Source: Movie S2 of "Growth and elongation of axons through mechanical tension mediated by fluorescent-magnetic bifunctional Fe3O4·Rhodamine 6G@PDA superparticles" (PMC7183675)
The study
The authors make superparamagnetic particles (FMSPs: a core of Fe3O4 nanoparticles with the dye Rhodamine 6G, about 50 nm, in a polydopamine shell), load them into neural cells, and test how the cells handle them and respond with or without an external magnetic field.

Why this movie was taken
It belongs to the tests of whether the particles harm cells or alter their differentiation. Primary dorsal root ganglion (DRG) neurons from 1–3-day-old Sprague–Dawley rats, cultured with NGF, were treated with FMSPs (10 µg/ml in the related experiment, which ran up to 72 h). No magnetic field is mentioned for this movie. Green is presumably FMSP fluorescence, over a grey transmitted-light image. The view looks like several adjoining fields joined together, so straight brightness edges are probably joins; the regular lines forming squares are not explained. Scale bar 400 µm. Frame interval and total duration are not given.

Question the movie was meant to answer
How do DRG neurons treated with the particles look and behave over time in culture, and is their normal differentiation affected?

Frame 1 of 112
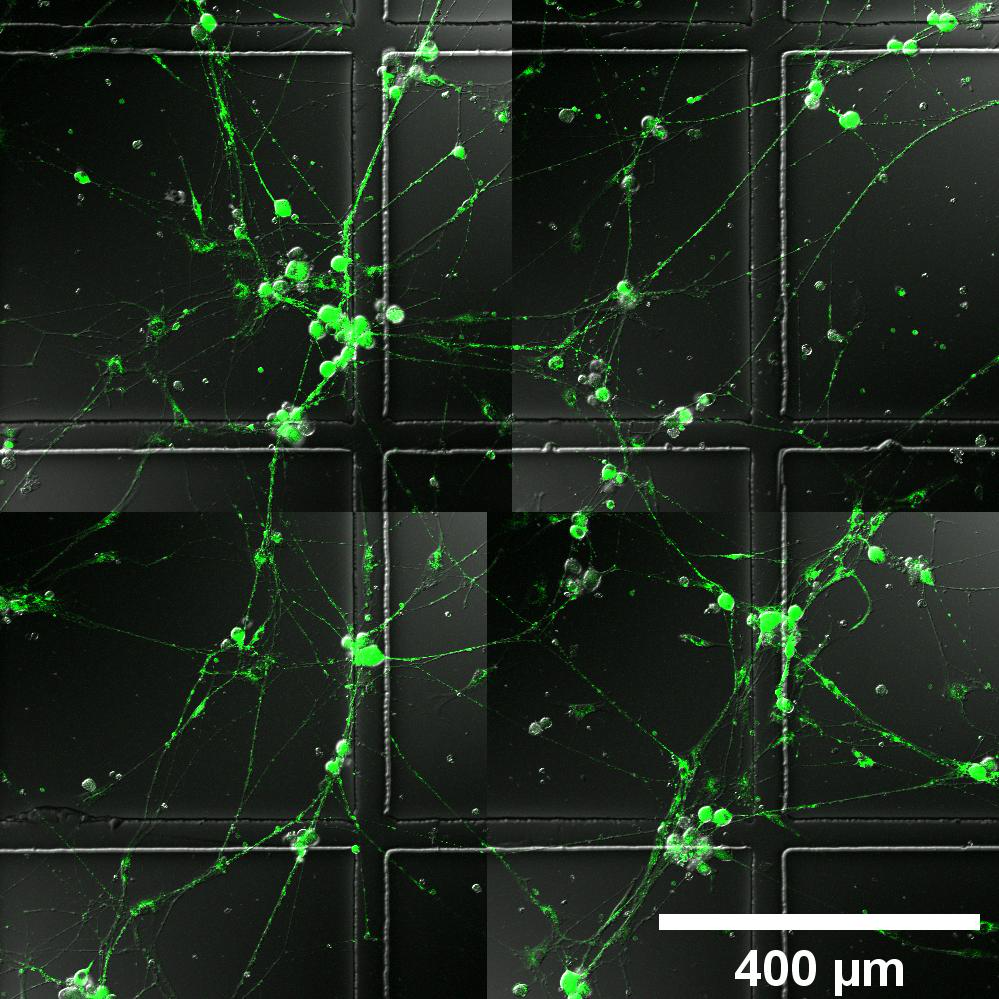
Sensory neurons from the newborn rat ganglia have already rebuilt a network in culture. Their rounded somata, roughly 20 µm across, sit singly or in clumps, and neurites running for hundreds of micrometres link them, some bundled into thick fascicles and others crossing alone. In DRG cultures generally, NGF acting through TrkA supports survival and axon growth, while motors on microtubules carry organelles between soma and growth cone. Spindle-shaped and flattened cells along and between the bundles are probably Schwann cells or fibroblasts that came with the tissue.

The FMSP signal, if it is particle fluorescence, is already widespread. It fills many somata, dots the neurites and speckles the probable glia, while some round cells in the same clumps carry little. Endocytosis into endosomes and lysosomes would explain the dots, but particles stuck to the membrane would look similar; directed movement along neurites would favour cargo inside. The unequal loading could reflect differences in uptake, cell type or health, since dying cells can also take up dye.

The test is whether loaded neurons keep their neurites and remodel them, or bead, retract and detach. At this point strongly loaded somata still bear long, continuous processes, so loading has not prevented neurite maintenance, though a single frame cannot show growth.

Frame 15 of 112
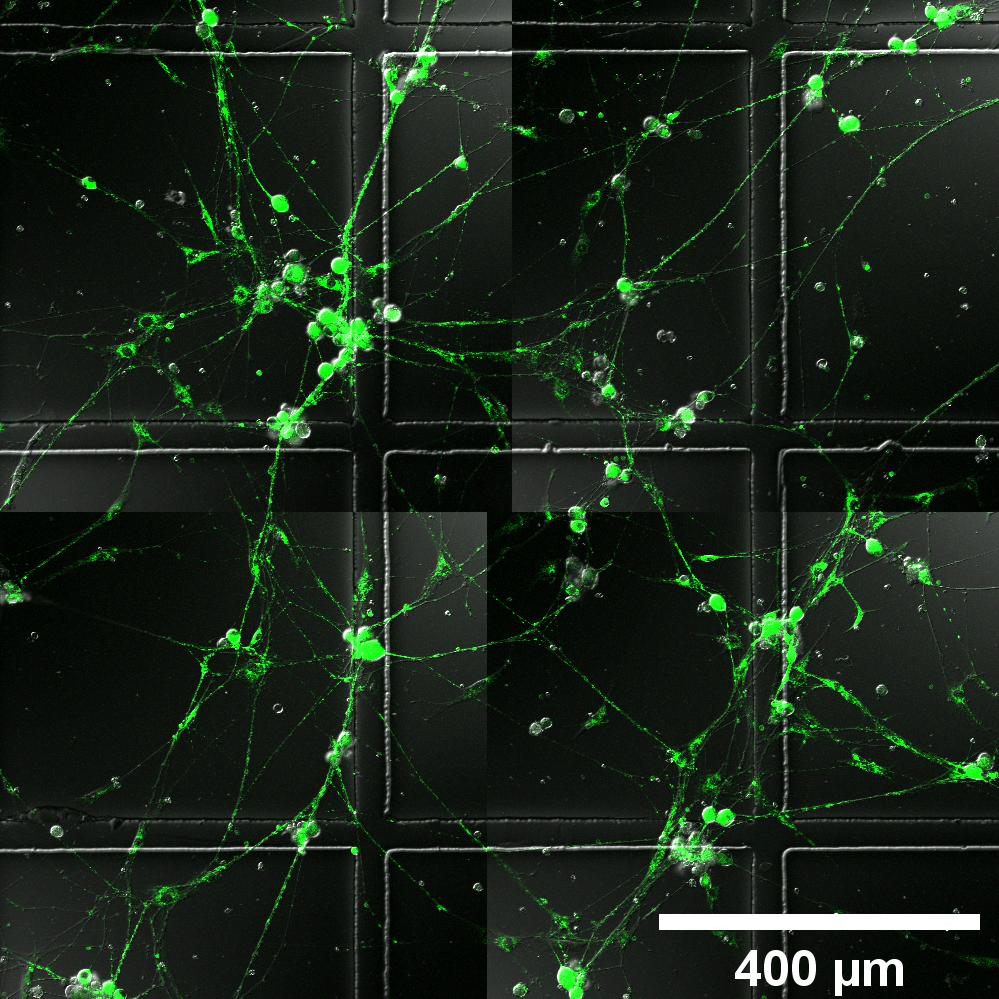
The network is holding while its mobile cells rearrange around it. Most loaded neuronal somata stay seated in their clumps or shift by about ten micrometres or less, and the long fascicles between them persist without widespread beading or retraction. Particle loading has therefore not triggered network collapse over this interval.

The probable Schwann cells and fibroblasts do most of the moving: they change outline, slide beside the bundles and cross open substrate, presumably by actin-driven protrusion and adhesion turnover. Above the densest right-hand clump, one FMSP-loaded cell body exchanges processes. Its curved, free-ended process shortens from roughly 80 to 65 µm and thickens toward its tip, while a thin, straight process emerges beside it and reaches about 100 µm, ending in a widened, growth-cone-like tip. A neuron or a glial cell could make such a process.

Several flattened cells show speckles ringing a dark, probably nuclear, centre. This favours particles in perinuclear endosomes or lysosomes, though surface-bound particles remain possible. A few somata turned from evenly filled to patchy; focus, cargo redistribution or early damage could explain that. Individual dots cannot be followed here, so axonal transport remains untested.

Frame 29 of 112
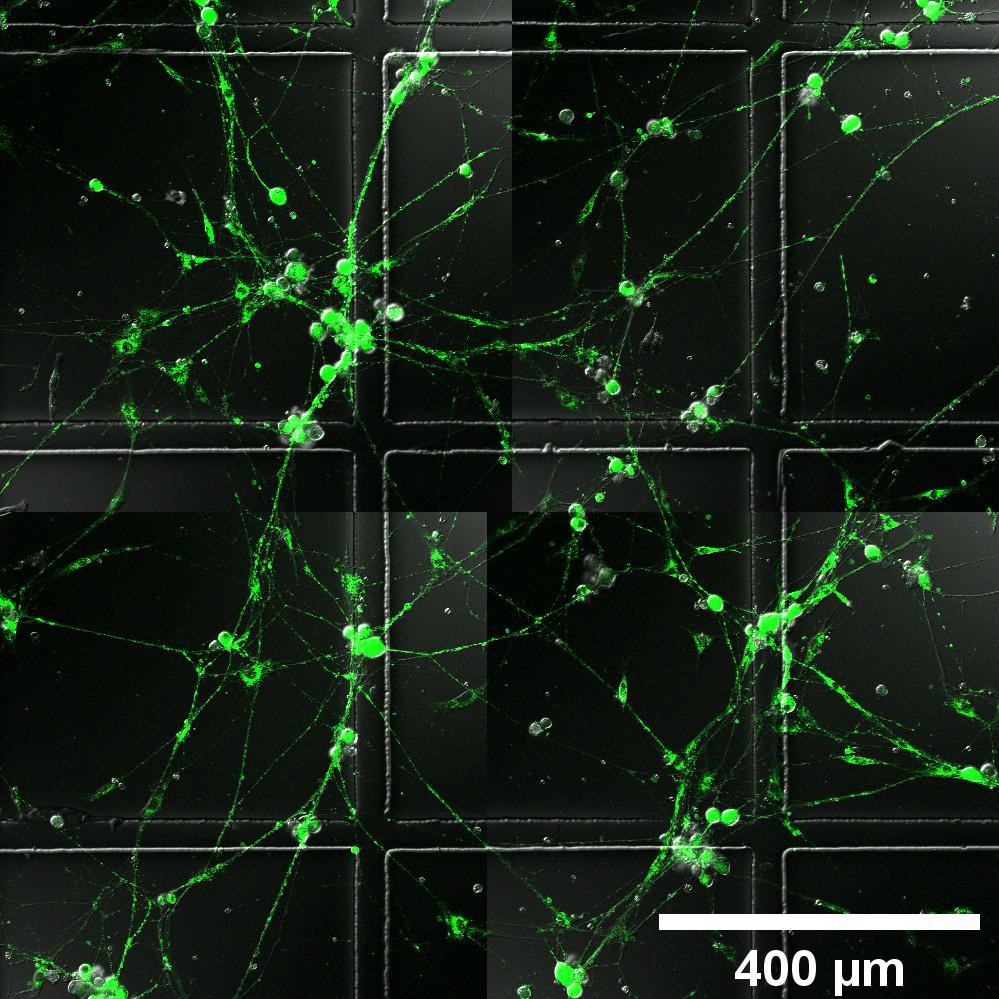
The support cells divide and remodel around a stable neuronal scaffold. Loaded somata hold their places and long fascicles persist, so there is still no widespread sign of particle-induced degeneration.

Left of the large upper clump, one of two flattened, speckled cells balls up, splits into two compact bodies about four frames later, and then spreads again, while its neighbour stays separately visible throughout. Division of a glial cell or fibroblast is the simplest reading, with vesicle-held particles reaching both daughters, although there is no DNA marker. A flattened cell at a lower-left neurite branch draws in and becomes compact but stays attached.

Nearby, a spindle cell with almost no FMSP signal crawls roughly 100 µm, so motility does not depend on loading.

Above the right-hand clump, the cell that was exchanging processes keeps doing so. Its curved process shrinks to a stub of about 25 µm, while the straight one lengthens from about 100 to 140 µm behind a broad, branching tip. Retraction here is therefore paired with outgrowth from the same loaded cell, unlike degeneration.

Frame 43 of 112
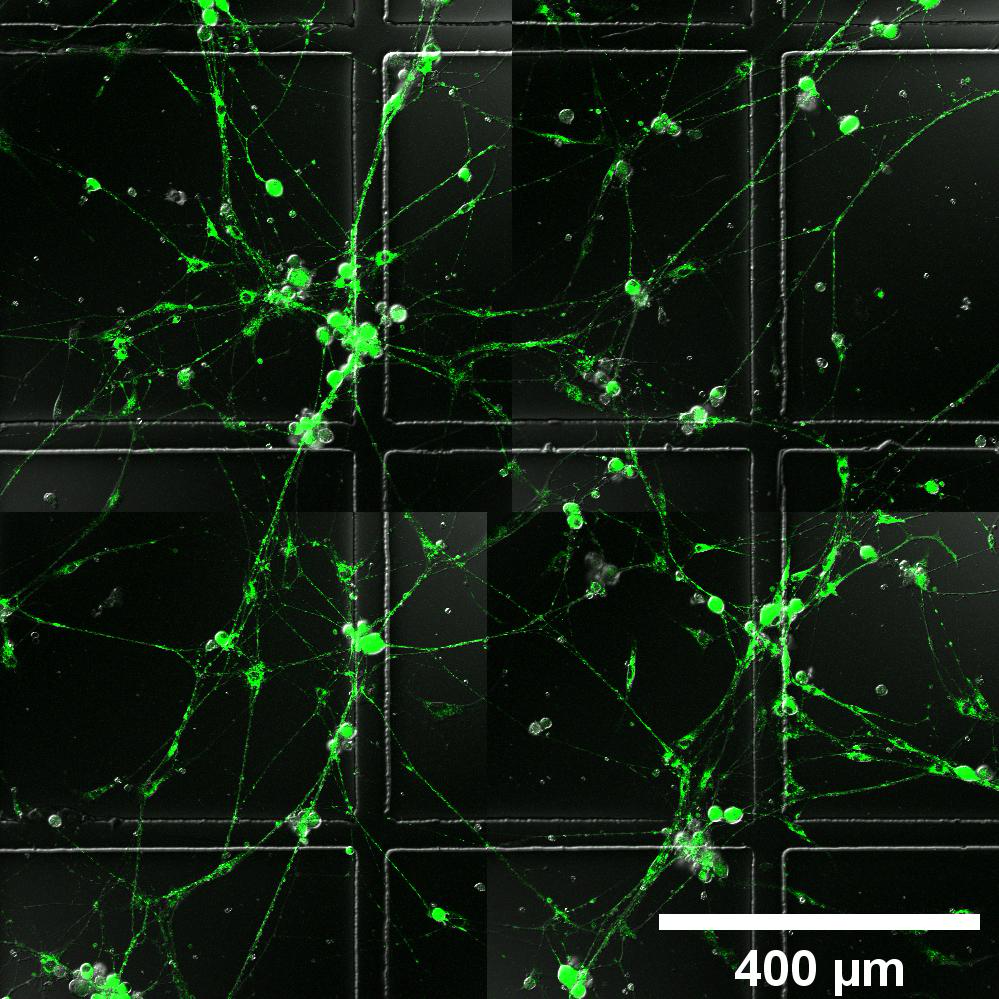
Glial or fibroblast-like cells keep dividing while the loaded neurons hold their somata and main fascicles. Left of the large upper clump, one speckled cell balls up and about five frames later resolves into two bodies, each soon showing a dark, probably nuclear, centre as it begins to spread. With the similar earlier sequence nearby, this strengthens the case for mitosis among particle-bearing support cells. The compact cell at the lower-left branch has loosened again and the branch persists.

A neighbour below the first cell gathers inward around a dark centre and is still small and round, so mitosis, stalled division or death remain possible. Two more spread cells on the right and lower side have only just rounded.

Above the right-hand clump, the straight process grows on to about 170 µm and turns downward, as its sister process is almost fully withdrawn.

In the upper right, the FMSP-filled part of a slender process advances about 25 µm and meets a long fascicle, which kinks at the contact, presumably under tension. A much fainter filament already followed this route earlier, so FMSP-laden cytoplasm or a second cell may have advanced along an existing link.

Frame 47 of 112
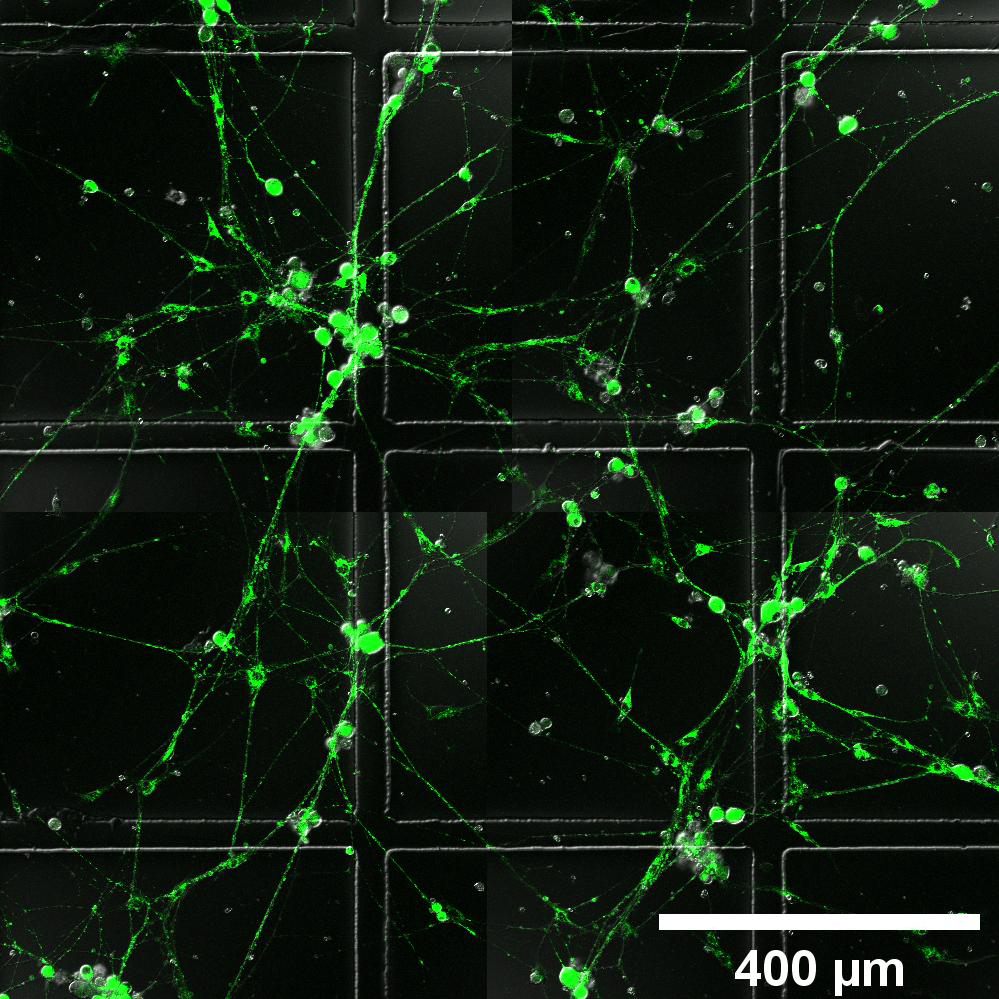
Support cells are rounding and dividing without disturbing the neuronal network. The lower cell that had recently rounded, between the two lower halves of the network, now appears as two compact, FMSP-bright bodies side by side, which supports cytokinesis with particles passed to both daughters. Left of the large upper clump, the cell that had stayed small and round also lengthens and resolves into two bodies, so slow division now explains it better than death. The rounded cell above and to the right of the densest right-hand clump instead turns patchy and irregular; it may be dividing or re-spreading, though blebbing from damage would look similar.

A speckled bipolar cell on the bundle above that clump balls up abruptly at the end of the interval. Such fast rounding fits mitotic entry, in which cells generally disassemble adhesions and stiffen their actin cortex, but detachment is possible. The bundle remains in place.

In the open area left of the right-hand clump, one flattened cell contracts and shifts while a spindle cell crawls roughly 40 µm. Loaded somata and main fascicles persist, arguing against acute toxicity but not testing differentiation directly.

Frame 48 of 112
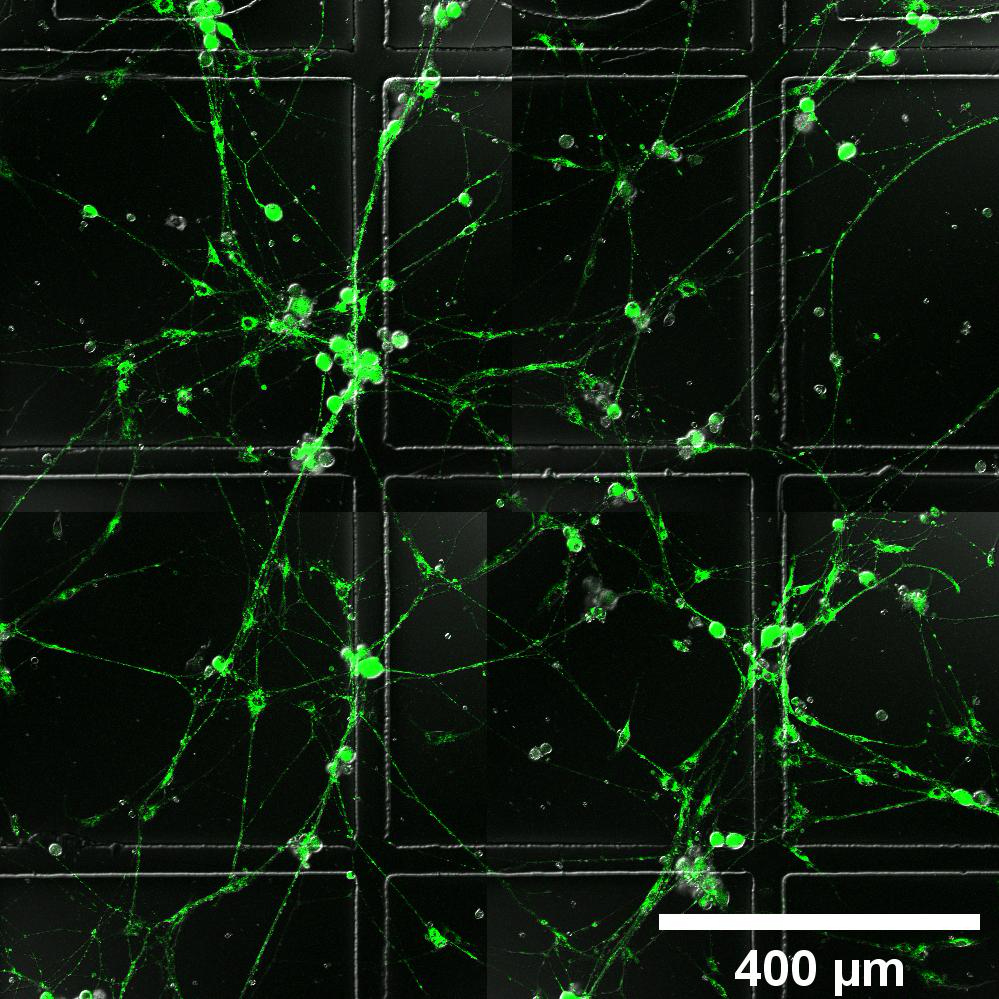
The network has not reorganised over this single step. Somata, fascicles and the gridded substrate all move together by about 30 µm, so the view shifted and the cells did not migrate as a group. Relative to the grid, loaded neurons keep their positions and their neurites stay connected, with no new beading or retraction. The somata and processes appearing along the upper edge have simply come into view.

Among the support cells, the two compact bodies between the lower halves of the network now form a less rounded, irregular FMSP-bright shape. This would fit daughter cells starting to flatten and rebuild adhesions after division, though one cell with two lobes could look the same. The cell that recently balled up on the bundle above the right-hand clump stays round and attached, so it did not detach immediately. Its persistence fits mitosis but does not rule out injury. The bundle beside it is intact, so its rounding has not visibly disturbed the axons.

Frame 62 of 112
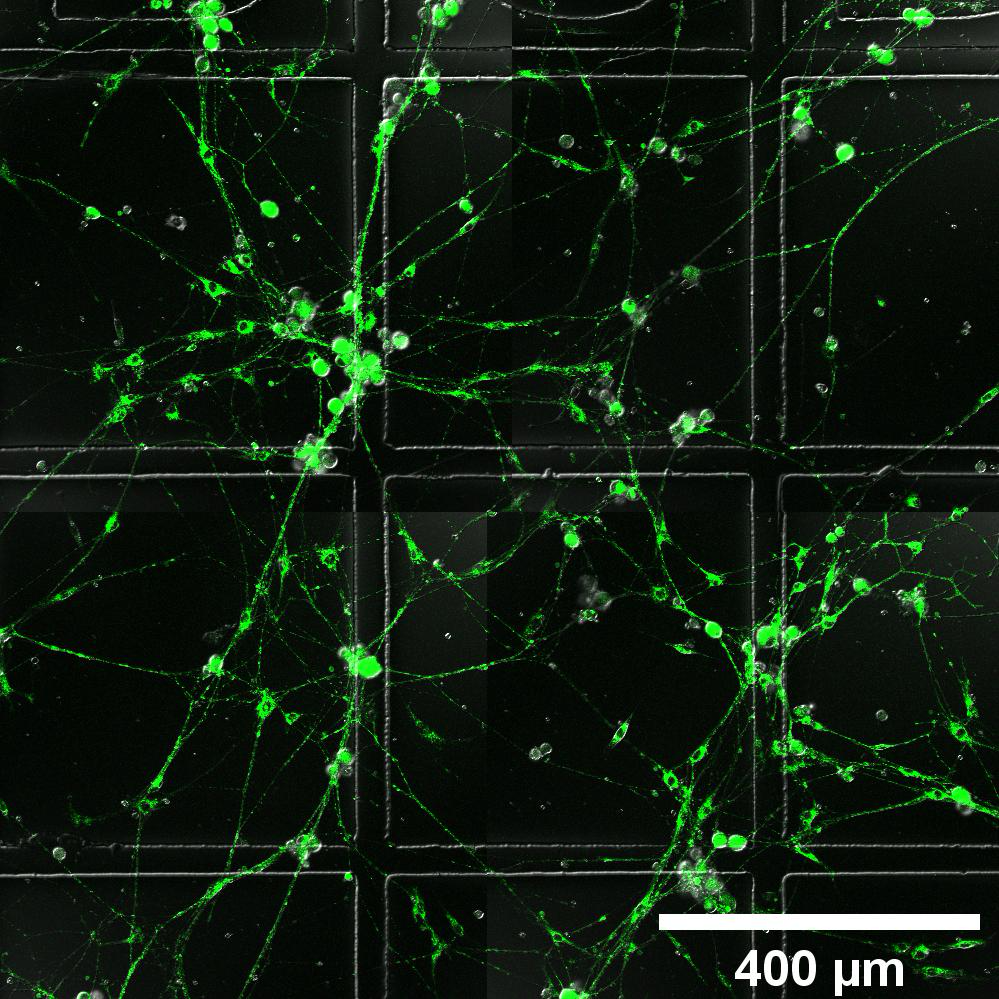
Loaded neurons keep the scaffold while support cells finish dividing and a process branches above the densest right-hand clump. Somata and main fascicles persist, and even the isolated, evenly filled soma above left of the large upper clump keeps its process to the fascicle.

Between the lower halves of the network, the irregular bright body opens into two slender, speckled cells beside a third neighbour, which favours completed division. The cell that balled up on the bundle above the right-hand clump splits into two round bodies that stay attached, and the patchy cell to its right separates into two cells. Left of the upper clump, the earlier pairs re-spread. Rounding was therefore mitotic in these cells rather than toxic.

The long process by the right-hand clump extends from about 190 to 230 µm, and its tip forks into fine branches, while an arm from a neighbouring stellate cell meets it partway. Actin-driven protrusion followed by microtubule entry could build these arms. The tip behaves like a growth cone, but the process may be glial or neuritic.

In the upper right, the slender link to the long fascicle is straighter and clearly speckled, suggesting a lasting contact under tension.

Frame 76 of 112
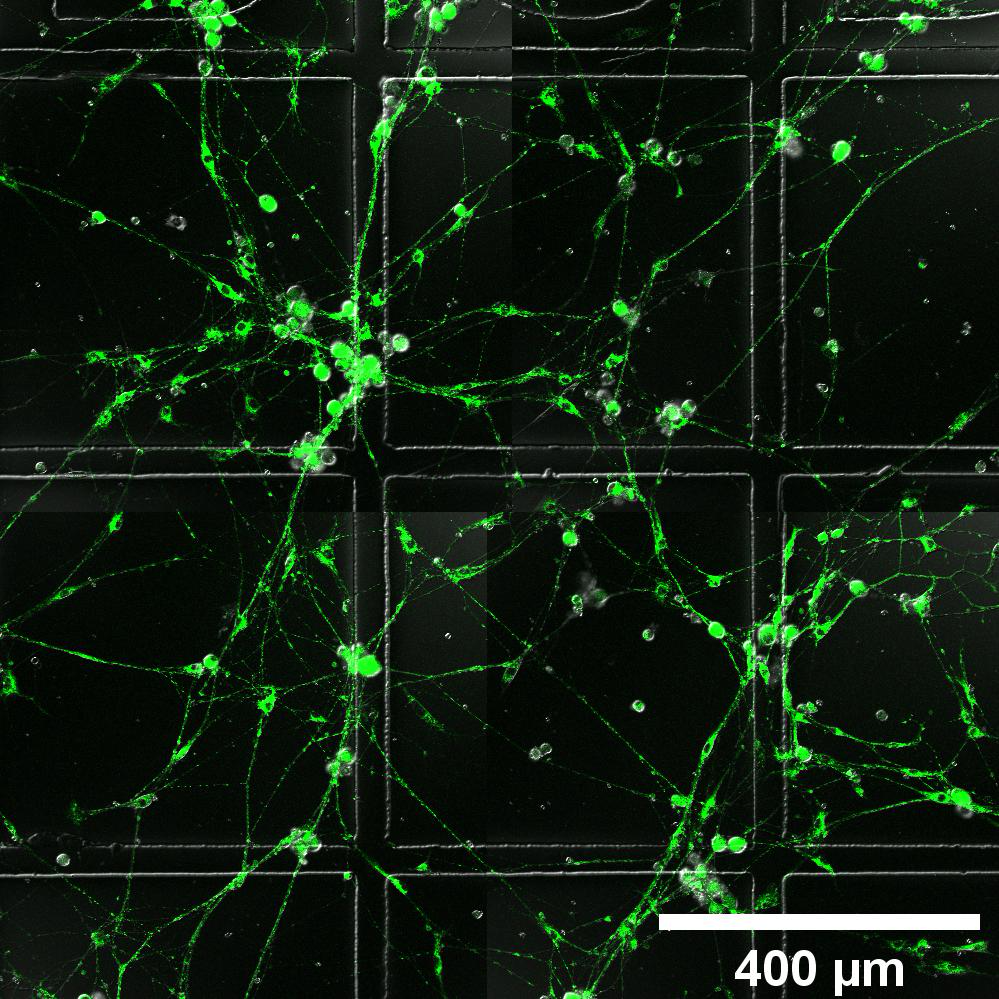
Processes are extending and making contacts while support cells stretch along the neuronal scaffold and loaded somata hold. In the upper right, a thin, FMSP-dotted process leaves a side bundle and advances about 50 µm, crossing two existing neurites near the long fascicle. Its steady, tip-led advance looks like a growing neurite. The slender link to that fascicle dims but stays in place, and a strongly marked spindle cell has moved onto a neighbouring bundle.

Above the right-hand clump, one branch of the long forked process reaches a thin neurite and straightens along it, while the other extends outward. Exploration has given way to contact.

Left of the large upper clump, a broad speckled cell narrows along its neurite, and elongated cells fill in along the ridge by the right-hand clump. This looks like Schwann cells following axons, but without a lineage marker it does not prove glial differentiation.

In the open area left of that clump, two spindle cells draw in their ends and become small spheres, one soon after the other. Neither visibly splits or re-spreads by the end, so mitotic delay, detachment or death are all plausible. Nearby axons stay intact.

